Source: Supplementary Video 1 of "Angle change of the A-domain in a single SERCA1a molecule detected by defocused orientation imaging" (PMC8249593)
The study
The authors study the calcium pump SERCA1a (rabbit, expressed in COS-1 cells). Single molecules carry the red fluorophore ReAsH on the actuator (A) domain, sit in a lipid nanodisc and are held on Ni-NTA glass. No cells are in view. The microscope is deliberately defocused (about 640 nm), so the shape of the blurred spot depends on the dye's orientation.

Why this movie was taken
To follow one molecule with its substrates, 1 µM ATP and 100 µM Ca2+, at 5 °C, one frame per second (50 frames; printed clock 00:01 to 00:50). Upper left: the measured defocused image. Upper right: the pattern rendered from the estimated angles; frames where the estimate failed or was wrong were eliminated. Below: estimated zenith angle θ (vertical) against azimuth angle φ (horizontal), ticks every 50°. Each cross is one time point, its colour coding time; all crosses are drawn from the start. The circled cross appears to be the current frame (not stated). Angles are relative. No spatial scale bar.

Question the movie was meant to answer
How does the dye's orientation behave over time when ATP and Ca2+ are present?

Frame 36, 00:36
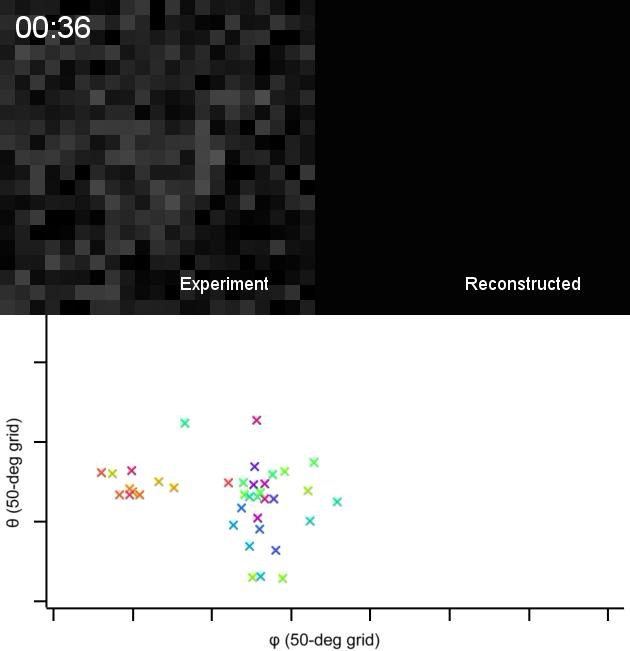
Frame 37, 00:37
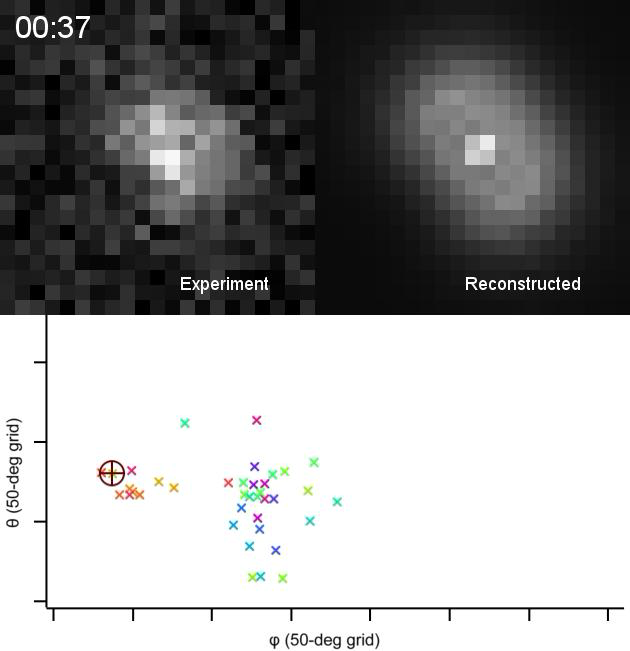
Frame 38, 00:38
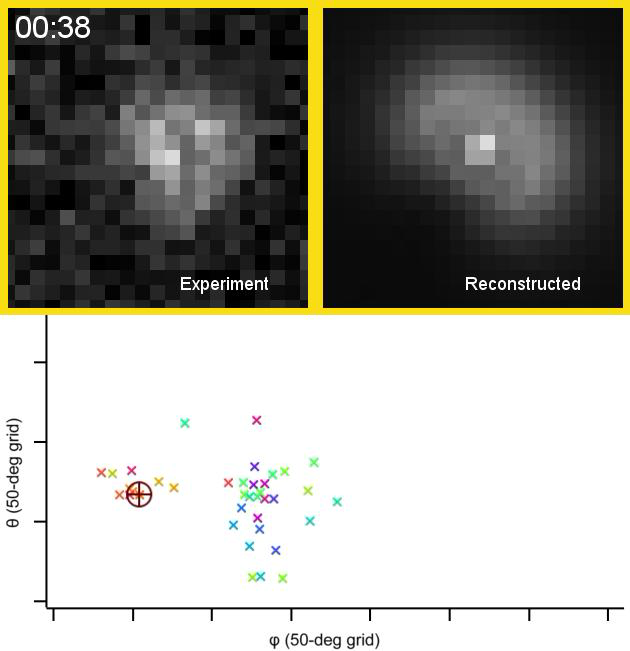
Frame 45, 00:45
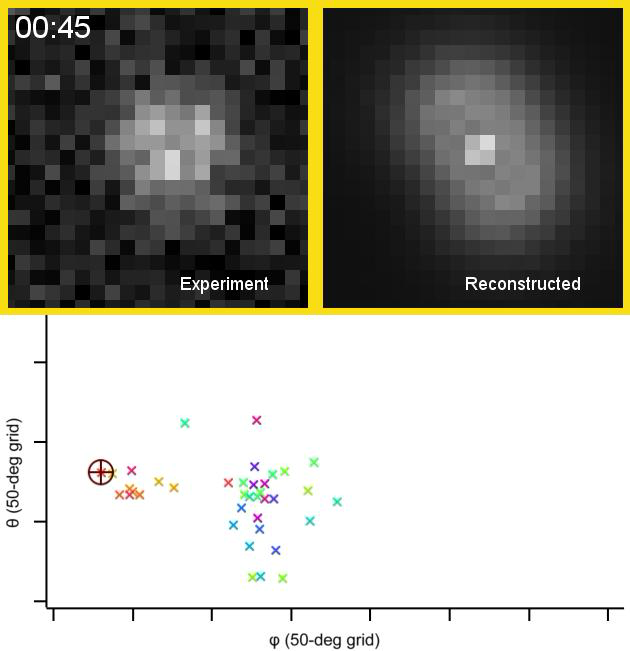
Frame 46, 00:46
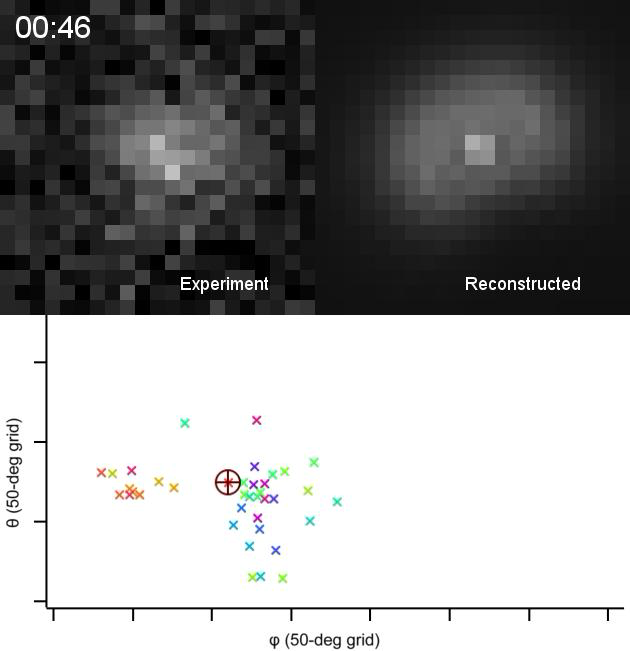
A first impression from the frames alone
One abrupt, lasting switch of dye orientation, about 90° in azimuth from the first group's centre, across a nearly dark second. Seen: accepted estimates stay out of the second azimuth group for 35 s. At 00:36 the spot almost vanishes, and from 00:37 to 00:45 the available estimates stay in the second group. The measured pattern changes its long diagonal, so the switch does not rest on the fit alone. Known: the E1P to E2P transition rotates the A domain by roughly 90°. Inference: this could be that rotation. A lag of more than 30 s followed by a step lasting no more than about two seconds fits a rare, fast transition at 5 °C and 1 µM ATP. Rolling of the nanodisc or rebinding to the Ni surface could look the same.

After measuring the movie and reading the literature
One pump molecule's dye flips orientation
In this movie the light pattern from a dye on one calcium pump switches once, within about two seconds, to a new orientation and returns about 13 seconds later, and the paper that published the movie already plots and interprets this event.

What cannot be tested comes first. This is one molecule with one switch and one return. The movie has no second dye on the nanodisc, no phosphorylation-dead mutant and no proof that this spot is a single emitter. The cause is inferred.

A calcium pump turns its actuator (A) domain when its phosphorylated form goes from E1P to E2P. The reader saw the dye turn and proposed that rotation. The turn is real, and the paper already reports it.

Fitted azimuth sits at a median of 131° in 26 frames up to 35 s and averages 51° in all 9 frames from 37 to 45 s, a step of 81°. The unfitted spot agrees: 25 of 27 frames from 9 to 35 match the first pattern (two ties), 13 of 13 from 37 to 49 match the second, and frame 50 returns. A change-point search lands on frame 37. So the stay lasts about 13 s, and the dark second is only the dimmest of five dim frames.

Fig. 4a-d prints this molecule, labels State 1 and State 2 and plots this step. The authors assign mainly E1PCa2 and E2P processing. They also provide BeF, low-ATP and thapsigargin comparisons, with about 4000 unmoving spots per control condition in live imaging. I could not open the supplementary pictures, so those controls are known from text.

Four measurements sit awkwardly with a simple single-dye turn. Brightness roughly doubles at the switch. The central dot moves 0.71 px one way while the authors' rendered dot moves 0.24 px the other, although an earlier estimator saw no shift. Four of 12 state-2 frames carry more first-pattern signal than noise alone should give. Three near-vertical estimates anticorrelate with their own images. The first two leave room for two emitters. Against that, first-state bursts reach the second-state brightness, the first pattern returns, and dot and centroid move in opposite directions, as a turning asymmetric pattern would.

Videos 2 and 3 each show two azimuth groups, but with rapid back-and-forth switching, no lasting switch and no clear brightness difference.

I put one dye reorienting at 0.81 and A-domain rotation at 0.60, resting on the paper's population controls rather than on this event. The supposed lag is a dwell whose start was not recorded. Observation confirmed, interpretation partly supported, already in the source paper.

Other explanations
1) Two emitters in one spot, one switching off and another on: 0.16. For: brightness step at the switch, darkest frame just before it, dot shift of 0.71 px unlike the rendered patterns, non-blinking emitters known in cover glass at 532 nm (PMC4759603), and Fig. 2d-e shows some spots on bare glass and unlabelled protein. Against: state-1 bursts reach 6609, about the state-2 level; the return at frame 50 needs a second swap; authors required a single bleach step or equal intensity (not seen in this movie).
2) Nanodisc rolling or rebinding: 0.15. For: two His-tags only; no orientation reference. Against: 0 of about 4000 control spots per condition changed; the earlier pattern returns.
3) Dye moving on its tag: 0.06. Controls argue against, untested here.
4) Fit or display artefact: 0.03. Against: raw-pixel tests. The degeneracy rule cannot create an 81° step.

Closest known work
PMC8249593 (source; opened): same molecule, same switch, same interpretation. Left as new: only a fit-free check, plus the brightness step, dot shift and three misfits in this one molecule.
PMC11977196 (opened at passages): LMCA1 [Ca]E2P structure, citing smFRET for a partly rotated A domain; different pump, structure and distance rather than dye angle.
PMC5872817 (Dyla 2017): tried, not available.
PMC4634324 (opened at passages): fixed-dye position and orientation on DNA; method only.
PMC4759603 (opened at passages): glass emitters; relevant to rival 1.

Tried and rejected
First pixel sampling sat on pixel boundaries, redone in a check. Background in a check was contaminated by coloured borders, redone in a check. A high-pass estimate of the dot position found no shift (0.09±0.08 px), but the pixel tables it printed showed the dot in different columns, so I refitted a peak on a curved background; the two estimators disagree and the second is preferred. A moment-weighted centroid shift (+0.35 px measured, +0.73 rendered) agrees in direction with a single dipole; the dot shift does not. Rotation test used three trial centres; only two gave rotations of 50-80°, the third gave 20° with r 0.90. Template simulation: about 90% correct per frame at signal 2000, 97% at 3000. Repeated frames not found; display peaks (248 of 255) do not saturate. Searches 21-25 and 32 found no other report of SERCA A-domain dye angle.

